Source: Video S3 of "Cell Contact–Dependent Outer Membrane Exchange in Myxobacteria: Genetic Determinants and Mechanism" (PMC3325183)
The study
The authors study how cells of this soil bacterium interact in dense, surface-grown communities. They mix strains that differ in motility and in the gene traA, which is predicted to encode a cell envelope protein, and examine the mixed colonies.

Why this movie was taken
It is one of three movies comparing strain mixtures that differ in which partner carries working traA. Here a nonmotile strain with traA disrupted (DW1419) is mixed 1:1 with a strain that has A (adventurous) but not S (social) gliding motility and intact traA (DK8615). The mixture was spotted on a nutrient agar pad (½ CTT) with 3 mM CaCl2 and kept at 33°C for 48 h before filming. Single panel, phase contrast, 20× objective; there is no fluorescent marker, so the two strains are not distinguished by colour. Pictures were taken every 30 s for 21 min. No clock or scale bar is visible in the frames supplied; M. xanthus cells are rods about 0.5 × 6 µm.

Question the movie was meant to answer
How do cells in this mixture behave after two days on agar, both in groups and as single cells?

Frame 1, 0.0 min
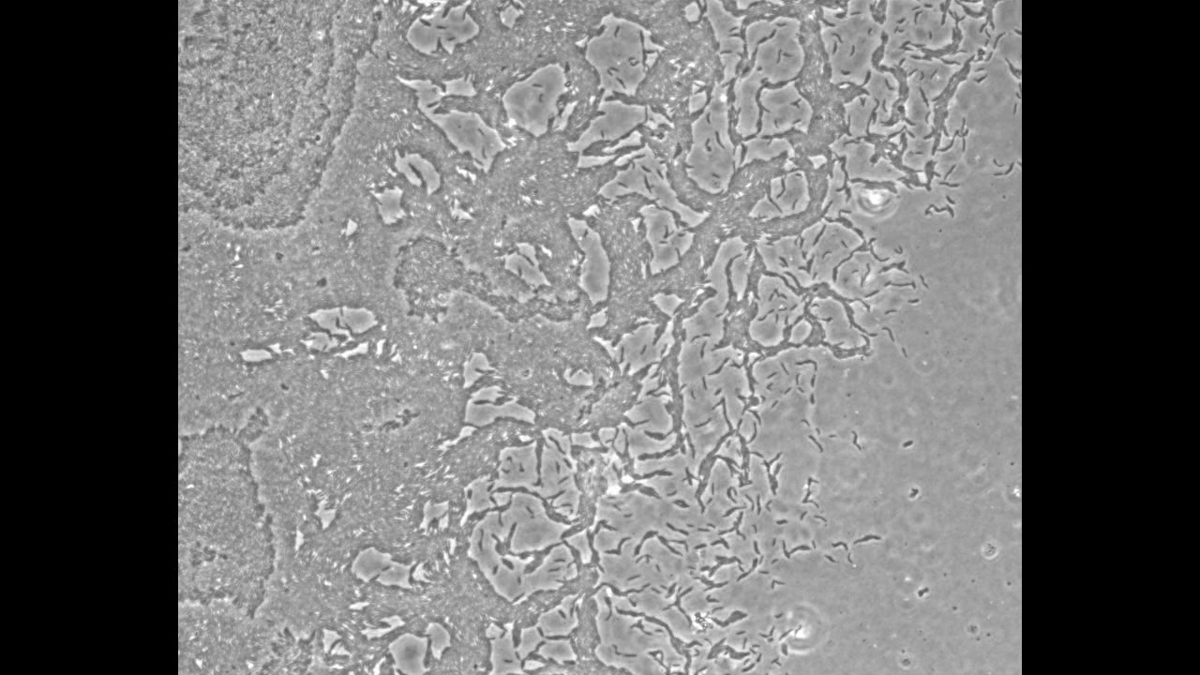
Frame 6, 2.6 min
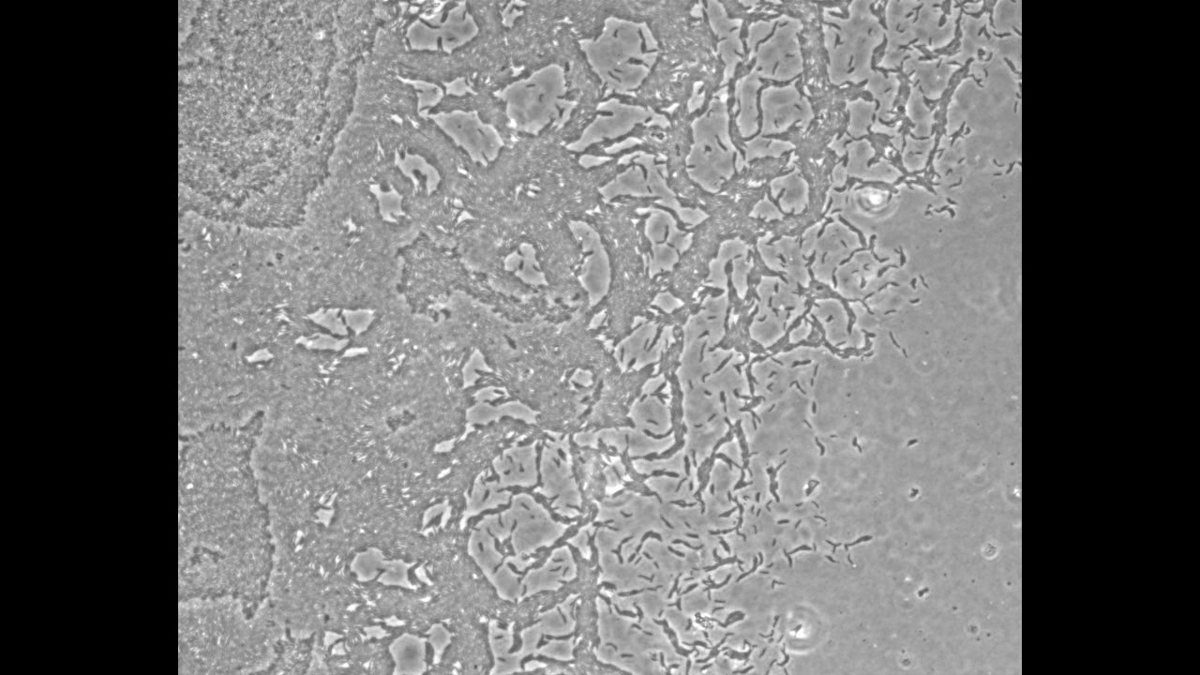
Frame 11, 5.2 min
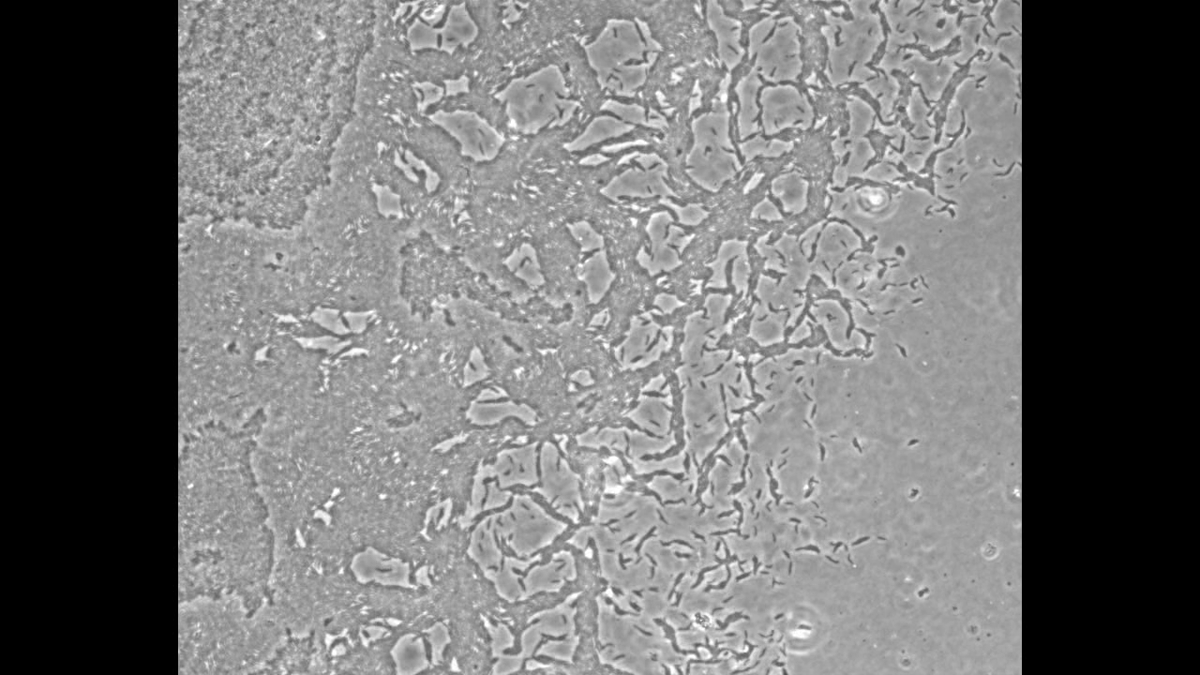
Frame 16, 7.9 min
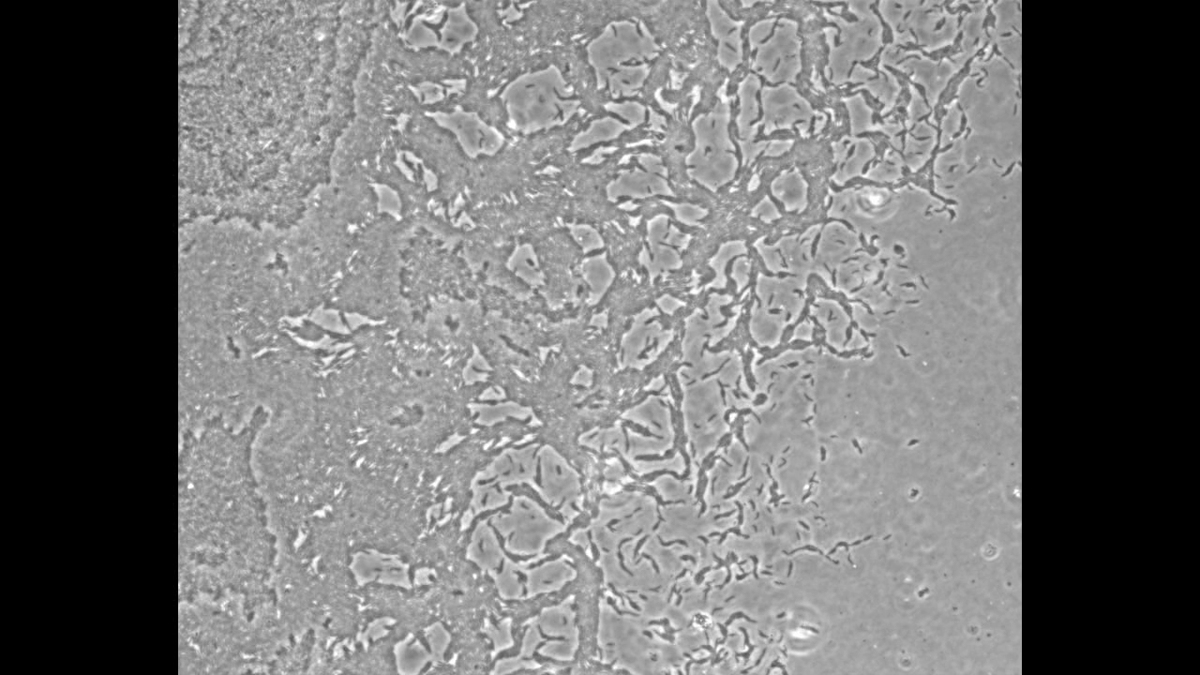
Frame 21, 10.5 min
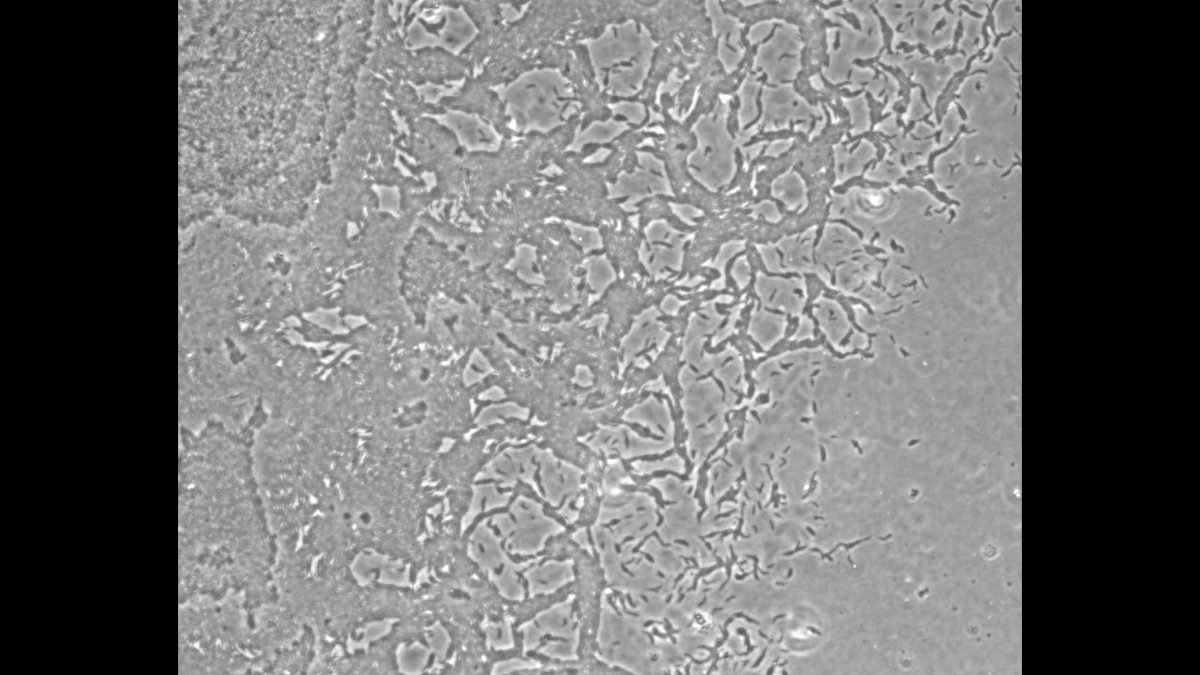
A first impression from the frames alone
Cells in the crowd keep moving while most isolated rods, which A motility should serve best, stay still. In the frames the packed streams and sheet are remodelled throughout, yet most lone rods on open agar or inside pockets hold their places for minutes and only a few glide. A motility is known to move isolated cells, so the reverse contrast would be expected if these rods were DK8615. Inference: passing motile cells may carry DW1419 cells outward and strand them, which would make the outlying rods a sorted, mostly nonmotile population beyond where DW1419 could go alone. Alternatives are that A motility at the edge is suppressed by lack of slime, drier agar or low density, or that DK8615 cells there pause for long periods. Each would say something different about what single-cell behaviour at an edge reports.

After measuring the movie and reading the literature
Fewer than half of lone edge rods stay still
In a mix of motile and nonmotile soil bacteria, 46 of 113 tracked lone rods on open ground were nearly still and 31 clearly glided, the crowd changed only somewhat faster, and at least a few single rods switched between resting and gliding, so stillness alone does not mark the nonmotile strain.

The deciding tests, strain labels and a pure DK8615 movie, cannot be run here. What can be tested is whether lone rods really stay still while the crowd moves.

The movie mixes equal numbers of a nonmotile strain and one that glides as single cells. The field drifts less than a pixel and no frame repeats. On open ground at the front, 46 of 113 scored lone tracks were nearly still, 36 were in between and 31 glided clearly. That is less than 'most', and the gliders are not few. Tracking loses movers more easily, so even 46 of 113 probably overstates stillness. Spells in place do look long, with 75% of sightings in spells of at least five minutes, but that figure over-weights long spells: of rods seen at the start, 35% were in place five minutes later.

The crowd does change faster than the lone rods, with a patch correlation after two minutes of about 0.7 against 0.85. The difference is modest and disappeared under a looser definition of isolation that let in parts of the sheet.

Stillness is often not a fixed property. Among 48 longer tracks only 6 never moved, and 17 had both still and gliding periods. Looking at each of the 17, about 10 were two rods meeting, parting or sliding on one another, 3 were unclear, and 4 were single rods that rested and moved. Four is a small count, but such rods cannot be read as nonmotile while they rest, and pairs that looked like still rods contained moving cells.

Video S2, with the mutation in the other partner, gave a similar still share, 44 of 99, with fewer gliders, 12 of 99. Video S1, where both partners have traA, gave the reverse contrast: frozen groups and slightly more mobile lone rods, in line with the paper.

Half the plated cells cannot move, and A+S- cells are known to stop and go. These two facts suffice for what was counted. Stranding of nonmotile cells remains untested. Departure of still rods was no more frequent when touching in S3, but nearly so in S2, and abrupt departures in isolation were rare, so a role for contact is open. Slow gliding, about 1.3 µm/min at the 90th percentile, also leaves room for weakened motility at the edge.

The paper calls S2 and S3 robustly motile in groups and single cells; Fig. 7 shows the same mixture without labels. The count of still rods is not reported there, but it is an ordinary consequence of the design.

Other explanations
(1) Passing motile cells strand DW1419 outward (about 8%). Untested: strain identity and transport. For: still rods exist beyond the packed area. Against: still share (41%) does not exceed the plated half; 4 single rods switch state; rods still for 2 min left their place as often isolated (122/1671 rod-frames, 7.3% per 30 s) as touching (10/121, 8.3%; Fisher p=0.72). In S2 touching was higher (18/157 against 126/1813, p=0.053), a hint in favour. That test also counts slow creep; in a second measure abrupt departures from open ground were rare (0.3-0.4% per 30 s), also in favour. Not decisive.
(2) A-motility weakened at the edge by low density, dryness or lack of slime (about 12%). For: slow speeds; 82% of sightings with no neighbour within 20 px were in spells of 5 min or more, against 38-52% nearer. Against: those sightings are repeats of a few objects; stillness did not rise steadily with distance from groups.
(3) Selection alone (about 5%): still rods are easier to isolate and track. For: contrast vanished with looser selection. Against: it is present with open-ground selection in both S3 and S2.

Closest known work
PMC2230681 (opened), nearest: in wild-type and A+S- cells 'individual cells are observed to move, stop, and move again'. Same: stop-and-go of lone A-motile cells. Differs: no nonmotile partner. Left as new: only the counts in this mixture.
PMC10495355 (opened): tracks A+S-, A-S+ and wild-type cells as scouts, loners and swarms during predation. Differs: prey, no nonmotile partner.
PMC4881031 (opened): well-isolated G+T- cells average 4.0 µm/min under a coverslip, with fewer single motile edge cells than wild type. Differs: interstitial assay.
PMC8651087 (opened): isolated TraAB-overexpressing cells reverse as controls do; little overlap.
PMC8570273 (opened): nonmotile DK11316 alone hardly expands.
PMC12376047 (abstract only): a nonmotile bacterium carried by a gliding colony of another species, precedent for the stranding idea.

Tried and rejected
Isolation by gap alone: includes sheet detections (map). Trend of stillness with local density: not monotonic. Width or darkness of movers: still objects were wider and darker, but moving detections include sheet fragments. Pause-and-move candidates from a check: five flagged; 1234 involves two rods, and 411 and 399 start with neighbours approaching. Stops in tracks 1941 and 273: on viewing each is one rod joining another; my earlier reading of 1941 as a lone stop was wrong. Overlapping two-minute windows (49% still) were replaced by the per-track count. Contact-triggered departure: the two measures disagree.

